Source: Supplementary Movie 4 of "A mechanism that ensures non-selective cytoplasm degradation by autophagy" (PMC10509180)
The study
The authors use Saccharomyces cerevisiae to ask how the isolation membrane, the cisterna that grows, bends and closes into an autophagosome, is shaped, and what the sorting nexin Atg24 and its partners do in this.

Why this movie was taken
It is the wild-type half of a live-imaging pair; the companion, Movie 5, shows atg24Δ cells filmed the same way. Cells express GFP–Atg8 (green, the marker used for isolation membranes) and Vph1–2×mCherry (red; Vph1 is a vacuolar membrane protein by general knowledge, the paper does not define it). Rapamycin, a TORC1 inhibitor that induces autophagy, was added and imaging began soon after. Fluorescence only, one frame per minute, printed clock 0 to 120 min. The picture is twice as wide as high and may be two fields side by side; this is not stated. Whether frames are projections is not stated for this movie. No scale is given.

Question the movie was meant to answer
How do the number, position, size and shape of GFP–Atg8 structures in wild-type cells behave over time after rapamycin addition?

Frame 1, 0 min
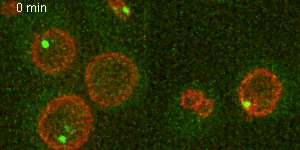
These budding yeast cells are being pushed into autophagy, and each outlined compartment is a vacuole, the cell's degradative organelle, marked by Vph1. From other work, rapamycin inhibits TORC1, letting Atg13 and the Atg1 complex assemble a pre-autophagosomal structure (PAS) beside the vacuole. Atg9 vesicles seed an isolation membrane there, Atg2 feeds it lipid, and Atg8 is conjugated to phosphatidylethanolamine on it. The membrane grows into a cup, closes around cytoplasm and fuses with the vacuole, which digests the inner vesicle. GFP–Atg8 should therefore report assembly, growth and loss of each structure. This wild-type movie sets the baseline for asking whether Atg24 helps shape that membrane.

At time zero most cells have a large, round vacuole, while one has two small adjoining lobes. Several already carry a compact GFP–Atg8 punctum; one has a second, fainter spot, and one large vacuole and the lobed pair have no clear punctum. These are probably PAS or early membranes, though the Cvt pathway also makes Atg8 puncta in growing cells. One punctum abuts the vacuolar membrane; others overlie the vacuole's interior, probably on its upper or lower surface, although one frame cannot exclude the lumen. No cup or ring is resolved. Faint GFP around the vacuoles fits a cytosolic Atg8 pool.

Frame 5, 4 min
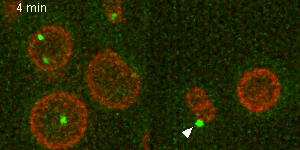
The cell with the small lobed vacuole builds a new Atg8 structure, fitting a PAS becoming an early isolation membrane. It has no clear punctum at 0 min; a faint one touches the Vph1 membrane at 2 min (arrowhead), brightens sharply by 3 min and stays bright and compact at 4 min. It keeps to the vacuole's edge while the lobes shift, suggesting tethering. Rapid Atg8 lipidation probably drives the rise, though entry into focus could contribute. No cup is resolved.

In the neighbouring cell, the edge punctum is faint by 1 min and gone by 2 min, fitting autophagosome fusion or disassembly, but also focal drift.

In the upper large vacuole, one punctum stays near the membrane while others jump across the interior and sometimes look split, as do those in the lower one. I therefore revise my first reading: these mobile puncta are more likely autophagic bodies tumbling in the lumen than structures on the surface.

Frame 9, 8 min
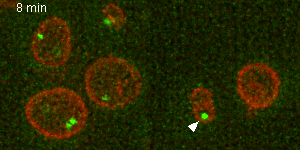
The arrowed Atg8 structure may be completing its life as an isolation membrane. It stays on the outer edge of the lower vacuolar lobe through 5 min, overlaps the Vph1 outline at 6 min, and lies inside it at 7 and 8 min, still bright and compact. One reading is that the autophagosome closed and fused, releasing its inner vesicle with the Atg8 trapped inside. About five minutes from first appearance fits autophagosome lifetimes reported in yeast. The lobes also turn over this interval, however, so a structure still tethered to the surface could simply have swung above or below the lobe. No cup is resolved, and the unchanged brightness does not settle it. Free tumbling would favour the lumen; a return to the rim, the surface.

In the two large vacuoles, mobile puncta keep relocating and blurring between minutes, supporting luminal autophagic bodies, while the upper one's near-membrane punctum persists, as a PAS-associated structure would. The adjacent large vacuole shows a faint punctum inside its outline at 8 min, of uncertain origin.

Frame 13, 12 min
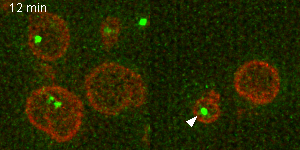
The arrowed Atg8 structure now looks more like one still held on the vacuolar surface than a released autophagic body. It stays bright and compact, meets the Vph1 rim again at 10 min, then shifts gradually inward by 12 min while the vacuole changes shape. That slow movement along one side weakens my suggestion that it fused at 7–8 min, though a body confined in the lumen remains possible.

The lower large vacuole shows the contrasting behaviour: its paired bright puncta vanish by 9 min, leaving faint, shifting signal, and a bright pair reappears elsewhere at 12 min. Tumbling luminal bodies passing through focus explain this better than repeated assembly.

In the upper large vacuole, the persistent near-membrane punctum brightens and enlarges at 11–12 min, probably by adding Atg8-bearing membrane, although focus could contribute. A bright punctum appears at 12 min at the edge of this field, beside no visible vacuole; its abrupt arrival suggests that it moved in from outside the field or came into focus, rather than assembling there. No cup is resolved.

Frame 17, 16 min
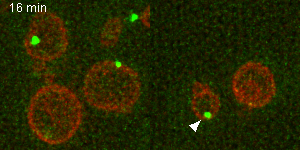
The arrowed Atg8 structure is behaving like a PAS or isolation membrane still tethered to the vacuole: it moves back to the rim by 13 min, sits on the Vph1 outline, partly outside it, at 14 min, and stays there through 16 min while the lobe above reshapes. My suggestion that it fused at 7–8 min now looks wrong. It has lasted about 14 minutes, longer than the brief lifetime I inferred, so it may be a slow-growing membrane or a PAS making successive autophagosomes.

The central large vacuole, which lies beside the upper and lower ones, gains a small punctum just inside its outline at 15 min, and a brighter one sits elsewhere on its rim at 16 min. This is probably new assembly sliding along the membrane, but two structures or focus could explain it.

The apparently isolated punctum starts near a vacuole that emerges at the field edge, but by 16 min it has moved away from it toward the small neighbouring vacuole, so which cell owns it is unclear. The upper vacuole's near-membrane punctum persists and is larger at 16 min, as expected of a growing isolation membrane. Faint luminal signals in the lower vacuole come and go, as tumbling bodies would.

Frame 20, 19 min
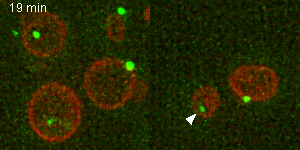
Two cells are now building Atg8 structures while the arrowed one fades. In the central large vacuole, the rim structure that was small at 16 min is larger and brighter from 17 min and remains so at 19 min. It stays on the Vph1 membrane, near where a small lobe appears, which fits an isolation membrane expanding by lipid supply and Atg8 lipidation. Its continuity supports one tethered site sliding along the rim, although focus may contribute.

The large vacuole beside the arrowed cell gains a weak rim punctum at 18 min that brightens at 19 min, probably a new PAS.

The arrowed structure lies inside the outline from 17 min and is smaller and dimmer by 19 min. Atg8 release by Atg4, fusion or focal drift could explain this.

The mobile punctum near the field edge reaches the small vacuole at 17 min and stays with it, so it probably belongs to that cell. Faint signal relocating across the lower vacuole again fits tumbling bodies. No cup is resolved.

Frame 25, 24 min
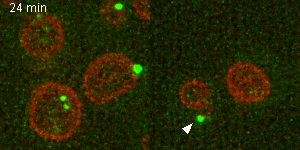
The arrowed cell is maintaining its assembly site rather than losing it, so the fading I noted at 19 min did not mark its end. Two Atg8 puncta lie on the vacuolar rim at 20 min; one brightens from 21 min while the other dims beside the small lobe, leaving only a faint trace at 23–24 min. This probably means a new isolation membrane is growing as an older structure sheds Atg8, but both could be parts of one structure seen at changing angles.

In the neighbouring cell, the rim punctum shifts inside the Vph1 outline by 21 min and is gone at 24 min, about six minutes after appearing. That fits autophagosome completion and fusion, although focal drift could also explain its loss.

The central cell's large rim structure stays put without clear further growth. The upper vacuole's structure, largest around 16–18 min, shrinks to a small punctum inside the outline by 21–22 min and then nearly disappears. That rise and fall fits an isolation membrane that grew, closed and lost its Atg8, though focus could contribute. In the lower vacuole, a rim punctum gives way to an interior pair at 23 min, possibly luminal bodies. No cup is resolved.

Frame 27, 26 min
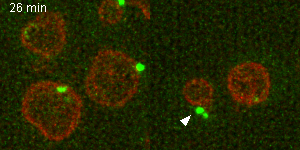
The arrowed cell's fainter second Atg8 structure brightens again beside the first. Only a trace of it remains next to the bright punctum at 24 min; it is clearer at 25 min, then markedly brighter and touching its partner at 26 min, on the same side as at 21–22 min. This continuity makes a second, persistent assembly site more likely than a membrane starting from nothing, with focus, rotation or renewed Atg8 lipidation behind the recovery. Part of one larger structure remains possible. The brighter punctum has not dimmed, so the cell shows no sign of handing one structure over to the next.

The central cell's rim structure holds its size and place, now large for about nine minutes, so its expansion has probably paused or finished without visible fusion.

In the lower vacuole, the interior pair gives way to a rim punctum at 25 min and an elongated one just inside another part of the membrane at 26 min. Such jumps still favour tumbling luminal bodies. The neighbouring vacuole's faint spot at 26 min may be renewed assembly, but is too weak to call.

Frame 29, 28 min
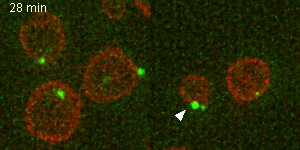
The arrowed cell keeps its main Atg8 structure bright on the vacuolar rim, while its smaller neighbour dims again and separates slightly by 28 min. Because this partner already faded and recovered around 24 min, another dip need not mean an ending; it may be stalled, losing Atg8 or leaving focus.

The central cell's long-lived rim structure becomes smaller and dimmer through 28 min while still on the outer side of the Vph1 membrane. Atg4 removing Atg8 from a completed membrane could explain this, as could focal drift. Faint signal inside that vacuole at 27–28 min could be a luminal body, but the frames do not show fusion producing it.

The upper vacuole gains a rim punctum at 28 min, either new assembly or entry into focus. The neighbouring cell's weak spot persists near the membrane, making renewed assembly more likely. In the lower vacuole, the interior punctum barely moves over three frames, so tumbling explains it less well. No cup is resolved.

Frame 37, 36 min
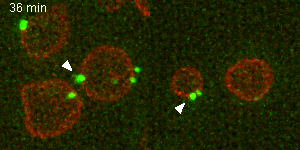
Three cells now carry prominent Atg8 structures at the vacuolar surface, as expected while TORC1 inhibition sustains autophagy. In the upper cell, the first rim punctum fades at 29 min; a bright one sits elsewhere on the rim by 31 min and enlarges through 35–36 min. This fits an isolation membrane expanding as lipid and lipidated Atg8 are added, although no cup is resolved.

The central vacuole shows a bright punctum inside its outline at 33 min, on the rim at 35 min and just outside it at 36 min (new arrowhead). It probably assembled on the upper or lower surface and slid into profile. The older rim site persists, joined by a second punctum at 36 min.

The first arrowed pair dims around 32–33 min and recovers, so the earlier dimming of its smaller member was probably focal rather than stalling.

In the lower vacuole, a punctum on the outer rim at 31–32 min suggests a surface structure, correcting my luminal reading of the bright signal; fainter interior spots may still be autophagic bodies.

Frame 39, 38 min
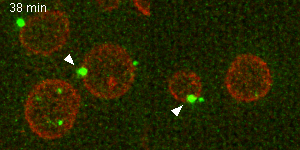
The cells mostly hold their largest Atg8 structures at the vacuolar surface while smaller ones turn over. In the central cell, the newly arrowed structure stays bright on the outer side of the Vph1 membrane for three frames, supporting a tethered isolation membrane. Across that vacuole, both rim puncta are present at 37 min but only one remains at 38 min. The loss fits fusion or Atg8 release, or focal drift. A Vph1-rich patch inside at 38 min could be folded membrane, but one frame does not link it to fusion.

The lower vacuole rounds up and keeps its rim punctum through 37 min. At 38 min the rim is bare and two bright spots and a fainter one lie inside the outline. A newly delivered autophagic body may be among them, but entry into the vacuole is not seen, and the surface structure may have rotated.

In the first arrowed cell, the smaller punctum separates further while both stay bright, favouring two structures. The upper cell's large structure persists. No cup is resolved.

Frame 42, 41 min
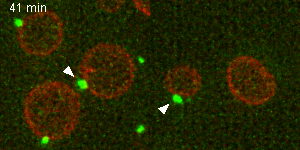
The cells keep their largest Atg8 structures docked at the vacuole while smaller ones come and go. In the central cell, the arrowed isolation membrane stays bright and compact and shifts along the Vph1 rim by 41 min, consistent with a tethered site. Its smaller partner sits just off the opposite rim at 39 and 41 min but is missing there at 40 min, when a similar punctum lies farther around. This is movement or focal change rather than proven turnover. The Vph1-rich patch disappears and reappears elsewhere, suggesting mobile folded or internal membrane.

In the first arrowed cell, the larger structure has expanded, its bright area roughly a third greater at 41 min than at 36, as an isolation membrane gaining lipid and Atg8 would. Its partner fades from 39 min to barely visible at 41 min, fitting Atg8 loss, fusion or focal drift. The lower vacuole's interior spots give way to one punctum inside the edge, then one on the rim from 40 min, weakening my suggestion of a newly delivered body at 38 min.

A bright punctum without a clear vacuole beside it appears at the edge of the central cell's field at 40–41 min, more likely entering the field or focus than assembling there. No cup is resolved.

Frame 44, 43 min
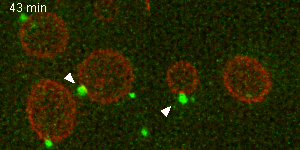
The cells keep their main Atg8 structures docked at the vacuole, but a small one is much more mobile. In the central cell, the arrowed isolation membrane holds its size and place, and its vacuole-facing side overlaps the Vph1 signal at 43 min. This fits close contact, or overlap in the optical section, rather than proven fusion. Its smaller partner is just off the far rim at 41 min, on the upper rim at 42 and on the lower rim at 43, so it is probably loosely attached and moving around the vacuole, unless different puncta are entering focus.

In the upper cell, the large rim structure dims by 43 min, while faint GFP–Atg8 signal shifts inside the vacuole. Atg8 release or focal drift could explain the dimming; the interior signal may be autophagic bodies.

The first arrowed cell's smaller punctum remains faint but visible, so its earlier fading did not mark fusion. The lower vacuole elongates while keeping its rim punctum. No cup is resolved.

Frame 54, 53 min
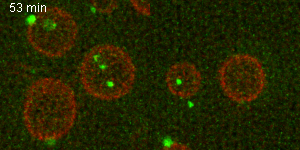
Both arrowed Atg8 structures now reach the end of their time at the vacuolar surface, as expected if each autophagosome has closed, shed Atg8 from its outer membrane through Atg4, and fused. In the central cell, the arrowed structure at 44 min is a small ring with a paler centre, about a fifth as wide as the vacuole: probably the profile of a rounded autophagosome. It keeps much of that width while dimming at 45–46 min and is gone by 48, about 15 minutes after it was first seen. Its smaller partner leaves the rim at 45 min, and interior signal then builds to three bright, roaming puncta by 52–53 min, probably newly delivered autophagic bodies.

In the first arrowed cell, the large structure likewise dims from 44 min while still broad, and is gone by 49. A punctum then appears just inside another part of that vacuole, crosses to the opposite side at 51 min and is nearer the centre at 53, like a free luminal body. Fusion itself is not resolved, and focal drift remains possible.

The first cell's smaller punctum brightens and outlasts its partner, so they were separate structures and a new isolation membrane may be taking over. The upper cell's rim structure recovers and grows through 53 min, while the lower one's dims.

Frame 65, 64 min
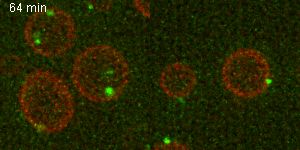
The cells keep turning over autophagosomes at the vacuole, some sites emptying as others start. The large vacuole beside the first arrowed cell, bare at 53 min, gains faint GFP–Atg8 on its rim at 57 min that sharpens and brightens through 64 min. Its fixed side and steady rise fit a new PAS recruiting and lipidating Atg8.

In the first arrowed cell, the smaller rim structure halves in brightness by 56 min, then is about three times brighter at 57, the very minute the bright interior punctum vanishes. It looks elongated at 58 and fades by 64. The interior structure may therefore have swung round to the rim, or focus may have shifted; this weakens both my luminal reading and my suggestion that a new membrane took over. The upper cell's large rim structure becomes broad and dim with a paler centre at 59 min and is diffuse from 60, leaving a small rim spot at 64. That is how an autophagosome shedding Atg8 from its outer membrane would look.

In the central vacuole, dim puncta wander like autophagic bodies, while one bright punctum stays near the same edge from 57 min, more like a surface structure. The lower vacuole's bright interior punctum, present from 57 to 62 min, is gone at 64. Fusion itself is not resolved.

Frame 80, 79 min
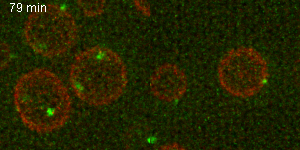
The large vacuole beside the first arrowed cell shows the rise and most of the fall of one Atg8 site. Its structure stays bright on the same side of the Vph1 rim through 74 min, then shrinks and dims from 76 to a small spot at 79 min, about 22 minutes after it appeared. Closure followed by Atg4 stripping Atg8 from the outer membrane would explain this, as would focal drift; no body appears inside to prove fusion.

In the central vacuole, the bright punctum I called surface-like probably roams instead: GFP–Atg8 forms a broad cluster at 66 min, splits into separate spots by 69, and is bright near the opposite edge at 74–76. Clumping and separating autophagic bodies fit best. The lower vacuole, bare at 64 min, holds a bright punctum near its edge at 66–69 min and two interior ones at 74–76, possibly newly delivered bodies, although entry is unseen.

Two more cells at the field edges hold bright puncta from 69 to 76 min. They look like neighbours only because two separate fields are joined here, so they are independent sites. The one on a vacuole at the edge of the arrowed cell's field is lost from 77 min; the other remains at 79. No cup is resolved.

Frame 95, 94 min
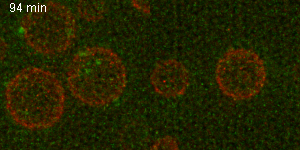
Most cells empty their Atg8 sites over this interval, and few bright replacements appear. The lower vacuole's bright punctum lies inside the outline at 79 min, overlaps the Vph1 rim at 82–84, sits just inside at 86 and leaves only a faint spot there at 89. I therefore think my suggestion of newly delivered bodies was probably wrong for this one: a surface structure sliding into profile fits better. Its rapid loss could mean fusion, Atg4 releasing Atg8, or focal drift.

The large vacuole beside the first arrowed cell finishes the decline noted earlier, its rim spot fading to nothing by 88 min, about half an hour after it first appeared, and the remaining bright field-edge punctum also dwindles.

The upper vacuole is the exception: GFP–Atg8 stays just outside one side from 82 to 94 min, probably a tethered structure, though it could belong to a neighbour. The central vacuole keeps a weakening site that shifts along its rim, while its interior signal roams and weakens, as bodies being digested might. In other wild-type yeast such bodies disintegrate almost at once (PMC9700044), so signal that lingers here implies slow breakdown, constant resupply, or structures on the surface. Bleaching may contribute to the general dimming. No cup is resolved.

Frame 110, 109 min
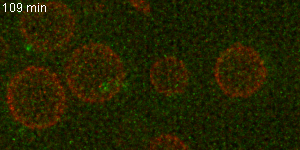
The cells stay in the quiet phase noted at 94 min, with GFP–Atg8 concentrated at two vacuoles. At the upper one, the bright structure slides along the outer side of the Vph1 membrane over about 15 minutes, keeping roughly the same distance from it. That fits a PAS or isolation membrane tethered to this vacuole and weakens my suggestion that it belonged to a neighbour. It has now been there about 27 minutes without clear growth, so it may be stalled or an assembly site in repeated use.

In the central vacuole, interior signal drifts and regroups: a bright pair near one edge at 102 min, diffuse in the middle at 104, and a loose cluster toward the opposite side by 109. Free autophagic bodies explain this best. Their rebrightening undercuts my reading that they were fading through digestion; focus probably contributed. A faint patch persists just outside the rim, brightest at 106 min, perhaps a weak PAS.

The other vacuoles show no clear new site, though weak ones could be lost in noise. No cup is resolved.

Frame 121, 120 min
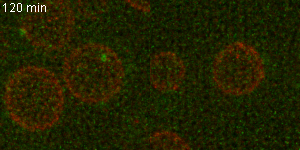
The cells end the movie still in the quiet phase, with clear GFP–Atg8 at only the same two vacuoles. At the upper one, the compact structure reverses course: it slides to the underside of the Vph1 membrane by 111–115 min, then returns within a couple of minutes to the flank it came from and stays there to 120, always just outside the rim. After about 38 minutes without clear growth, this looks more like a tethered PAS than an isolation membrane nearing closure.

In the central vacuole, interior puncta change position between frames, blur at 118 min and return as one bright spot at 120, as free autophagic bodies would. Spots on or just outside its rim at 113 and 116 min could instead be a mobile surface structure.

Across two hours, these wild-type cells showed mostly one or two compact Atg8 sites per vacuole, the clearest rising and falling over roughly 10–30 minutes; none was resolved as a cup, and one looked briefly ring-like as it dimmed. The late decline may reflect reduced initiation, but bleaching could hide weak sites.

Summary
Rapamycin inhibits TORC1. From other work, this activates Atg1 and builds a PAS beside the vacuole, where Atg2-supplied lipid and lipidated Atg8 expand an isolation membrane. It closes, sheds outer Atg8 through Atg4 and fuses with the vacuole.

These cells already had Atg8 puncta at 0 min. The first arrowed cell gained one from 2 min that faded by 19, then carried a bright one until 48, probably a successive structure, largest around 40. The upper cell ran through repeated rises and falls, peaking near 16, 35 and 54 min. The central arrowed structure, in view from 33 min, was briefly ring-like at 44, dimmed in place and was gone by 48. The vacuole beside the first arrowed cell carried a site from 57 to 87 min. These losses fit closure, Atg8 release and fusion, but fusion was not resolved, and focal drift remains possible. Mobile interior puncta were probably autophagic bodies, although several I first called luminal later looked surface-bound. From about 94 min few sites remained; Vph1 also dimmed, so bleaching probably contributes.

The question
The movie answers partly. Wild-type vacuoles usually carried none to two distinct GFP–Atg8 structures, occasionally three or more including interior ones (36 and 53 min). The clearest lay on or just outside the Vph1 membrane (19, 36 and 64 min), often near one place but sometimes sliding. They stayed compact, sometimes elongated or paired; many enlarged, then shrank and dimmed over roughly 10–30 minutes. No cup appeared. A ring with a paler centre shows at 44 min, and saturated signal could hide others. Absolute size lacks a scale, and lifetimes are vulnerable to focus. In the atg24Δ companion, structures instead lengthen into rods and curved strips: at 30–45 min about a third are more than twice as long as wide, against about one in eight here. Atg24 therefore appears to keep the isolation membrane compact. Sites also become scarce and dim late in the companion, so the late decline is not specific to wild type.

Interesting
First, the arrowed cell's two vacuolar lobes at 0 min become one round, larger vacuole by 36 min, and three larger vacuoles also widen by roughly 12–20% over two hours. This probably reflects vacuole fusion and swelling under TORC1 inhibition, though the section could hide a lobe. I am moderately sure; z-stacks with and without rapamycin, and in a vacuole-fusion mutant, would test it.

Second, neighbouring Atg8 structures at that vacuole (36 min) had different fates: the larger was gone by 49 min while the smaller persisted. One vacuole may support two assembly sites at once. I am moderately sure, although the smaller one's sudden brightening at 57 min, as an interior punctum vanished, blurs its later history; marking the PAS with Atg17 or Atg13 would distinguish two sites from one dividing membrane.

Third, the central vacuole's interior puncta roam and regroup up to 120 min. In other wild-type yeast, autophagic bodies disintegrate almost at once, whereas cells lacking vacuolar proteases or Atg15 accumulate them (PMC9700044). The lumen also gains no visible diffuse GFP here, as digestion of GFP–Atg8 might produce, though bleaching could hide it. Breakdown may be slow in this strain, whose protease genotype is not stated, or some puncta lie on the surface. I am unsure; fast z-stacks, and comparison of *pep4Δ* with *PEP4* cells, would help.

